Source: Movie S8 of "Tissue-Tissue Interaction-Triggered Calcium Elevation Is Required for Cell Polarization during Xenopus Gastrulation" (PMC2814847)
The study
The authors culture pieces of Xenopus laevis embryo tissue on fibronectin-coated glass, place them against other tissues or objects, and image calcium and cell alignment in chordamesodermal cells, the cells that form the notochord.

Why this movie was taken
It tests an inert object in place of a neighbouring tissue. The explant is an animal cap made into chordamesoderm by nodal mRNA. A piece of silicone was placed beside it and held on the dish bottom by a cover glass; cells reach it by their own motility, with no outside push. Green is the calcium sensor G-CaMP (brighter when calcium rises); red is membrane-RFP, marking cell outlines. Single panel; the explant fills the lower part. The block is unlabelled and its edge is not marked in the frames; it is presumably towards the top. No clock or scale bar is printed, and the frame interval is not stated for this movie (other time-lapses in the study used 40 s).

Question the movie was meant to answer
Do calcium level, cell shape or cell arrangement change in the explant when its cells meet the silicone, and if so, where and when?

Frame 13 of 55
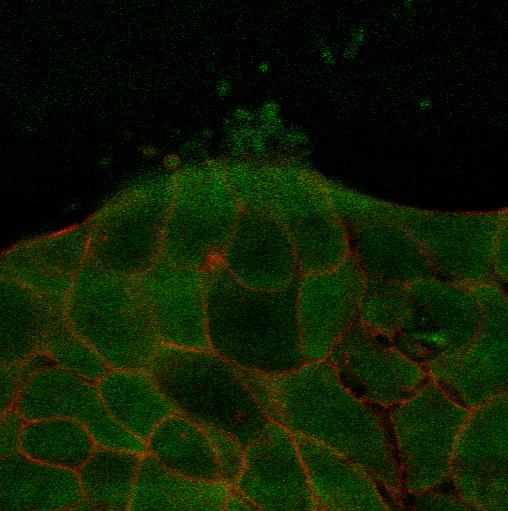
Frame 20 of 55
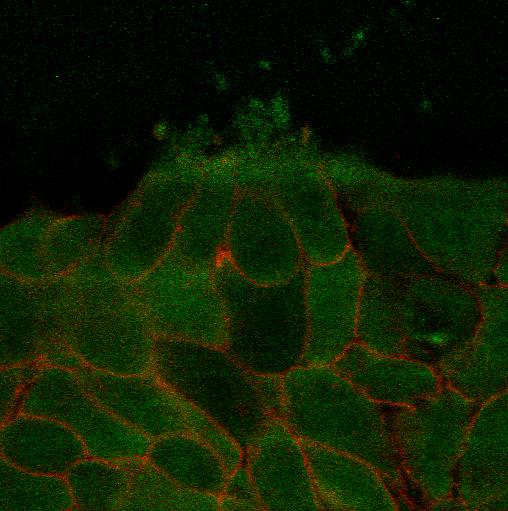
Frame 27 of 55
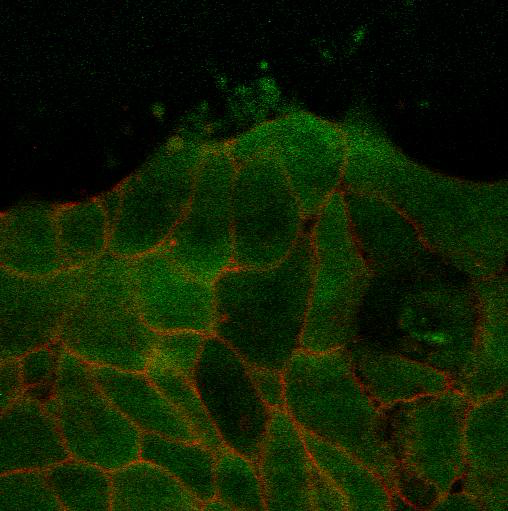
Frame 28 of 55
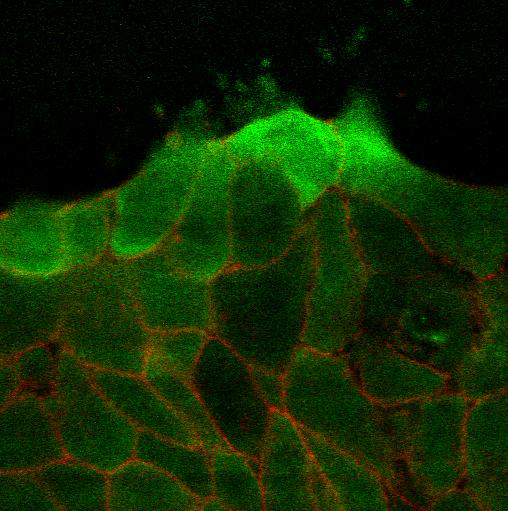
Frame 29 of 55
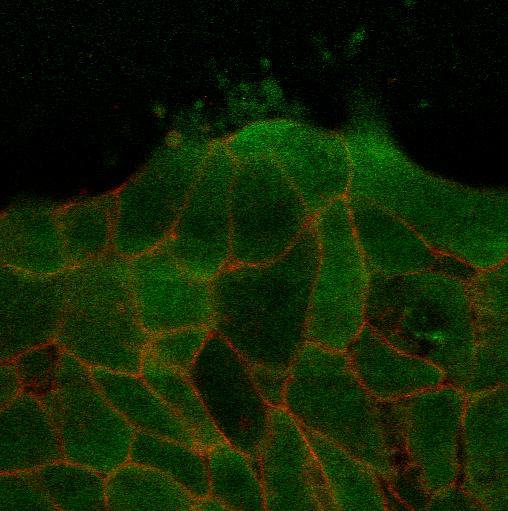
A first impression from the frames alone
Two synchronous one-frame calcium pulses restricted mostly to cells with a free edge. Seen: G-CaMP about doubles at frame 10 in two separated groups, then rises two- to nearly threefold at frame 28 in more marginal cells on both sides of the tongue. Both pulses are mostly gone one frame later, and membrane-RFP does not brighten in parallel. The rounded dim leader tucked behind the tip responds little or not at all both times although it touches strong responders. Inference: simple passage from cell to cell through shared contacts does not easily explain this. A stimulus sensed at the free or substrate-facing edge, or a secreted signal acting on competent cells, fits better. The dim leader may also carry too little sensor or lie at another depth. Silicone contact is not visible, so the trigger is unknown.

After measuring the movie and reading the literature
Brief calcium pulses in front cells near silicone
Twice in one movie of a frog-embryo explant, cells at or near its front margin flash with calcium for about one frame; the paper already shows both flashes, and at about one frame a minute the movie cannot tell how they start or spread.

The mechanism cannot be tested here. The movie has about one frame a minute, one plane, no marked silicone edge, no cytosolic reference and no blockers.

What is seen is two calcium pulses in one chordamesoderm explant. At frame 10, 3 of 7 measured margin cells rise above 0.4 dF/F, one of them insecure because red rose too, and so does 1 of 8 cells without a free edge. At frame 28, 6 of 6 margin cells rise and 0 of 9 measured cells behind them. Background and deep cells stay level, and the response falls from 1.13 in the outer 40 pixels to 0.06 beyond 120 pixels at frame 28. The pulses are thus real, and the marginal bias is strong in one of them only.

Some measurements cut the other way. Ordinary changes have an sd of 0.13 but reach 2.74 where edges move, and red rose at the tip wedge (+1.11), L3 (+0.36) and right mid (+0.39), so the largest green values are partly movement. Four margin cells were quiet at frame 10. Frame 28 is a nearly continuous band rather than two groups. After it, two right-hand cells brighten a frame late, one only in its rear part and one in the second row, so the pulse is not strictly synchronous.

The rounded dim cell is one cell. It gave -0.07 at frame 10 and +0.35 at frame 28, with a gradient towards bright neighbours. A cell with lower baseline rose +2.12, which weakens but does not exclude low sensor. Depth is open, and by frame 28 it lies behind the tip cell.

Fig. 4C prints frames 10, 20, 28 and 40 as 0, 10, 18 and 30 minutes. The paper gives 10-20 s per signal and shows spread within 12 s. A patchy wave missed between frames would look like this, so the argument against passage from cell to cell does not hold. An edge-sensed stimulus or released ATP is not excluded either; the quiet gap at frame 10 favours a signal that skips in-plane contact, or two coinciding flashes.

Multi-cell flashes occur in 5 of 5 other movies opened, one provoked by a needle. By eye 1 of 8 mapped events, S1 frame 9, is biased to the margin.

The source already marks both pulses, and the same laboratory reported first-row transients in migrating mesoderm. Left over are one weak cell and two late cells. I viewed Figs 1, 3, 4, S1 and S2; Fig. 7C, the furrow with P2Y11 depletion, was read as text only.

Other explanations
Not exclusive; the percentages are judgements.
1. Edge- or substrate-sensed stimulus reaching many front cells at once (about 30%). For: 6 of 6 margin cells and 0 of 9 behind at frame 28. Against: 4 of 7 margin cells quiet at frame 10, a responding follower, a late second-row cell.
2. Secreted signal such as ATP as carrier (about 40%, can overlap the best account). For: could cross the frame-10 gap; P2Y11 depletion lowers flash frequency in the furrow version (text). Against: untested here.
3. Dim cell only has too little sensor (about 15%). Against: one cell, L3, started lower (F0 23 versus 29) and rose +2.12. This is one comparison, and F0 also depends on depth, nucleus and autofluorescence; L3 red rose +0.36.
4. Dim cell's responding part is out of plane (about 45%). For: no clear membrane closes its front at frames 9-10; the outline closes over frames 13-22.
5. Focus, illumination or display artefact (under 3%). Against: steady background and deep cells in the same frame.
6. Two unrelated flashes coinciding at frame 10 (about 25%).

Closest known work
Nearest: PMC2814847 (the source, opened). Same movie, same two pulses in Fig. 4C; says flashes stay in one cell or spread to several. Left as new: one weakly responding neighbour and two late right-hand cells, in one explant.
PMC5799360 (opened at passages, same laboratory): Xenopus leading-edge mesoderm has far more calcium transients in the first row than in the second or third; cytochalasin D did not stop them. Same: front-row bias. Differs: other mesoderm, FRET sensor, transients of about 3 min.
PMC8601605 (opened at passages): Drosophila wing disc, initiator and standby cells joined by gap junctions. Same: unequal responsiveness of cells in a sheet. Differs: organism and tissue.
PMC4980486, PMC5317010 (search openings only, not opened): intercellular waves in wing discs.

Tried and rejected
- Lamp, gain or focus artefact: rejected by steady background and quiet deep cells.
- Repeated frames: none obvious.
- Strict free-edge rule: fails at frame 10, where 4 of 7 margin cells are quiet and 1 of 8 inner cells responds.
- Low sensor as sufficient reason for the weak cell: weakened by one cell, not excluded.
- Late flank at frame 11: set aside because of movement.
- Order within frames 10 and 28: not resolvable at about 1 min.
- Per-cell test in S9: not done; it is greyscale with burned-in dots and flat saturated areas.
- My first version said red did not rise in the main responders; corrected above (tip wedge, L3, left edge).

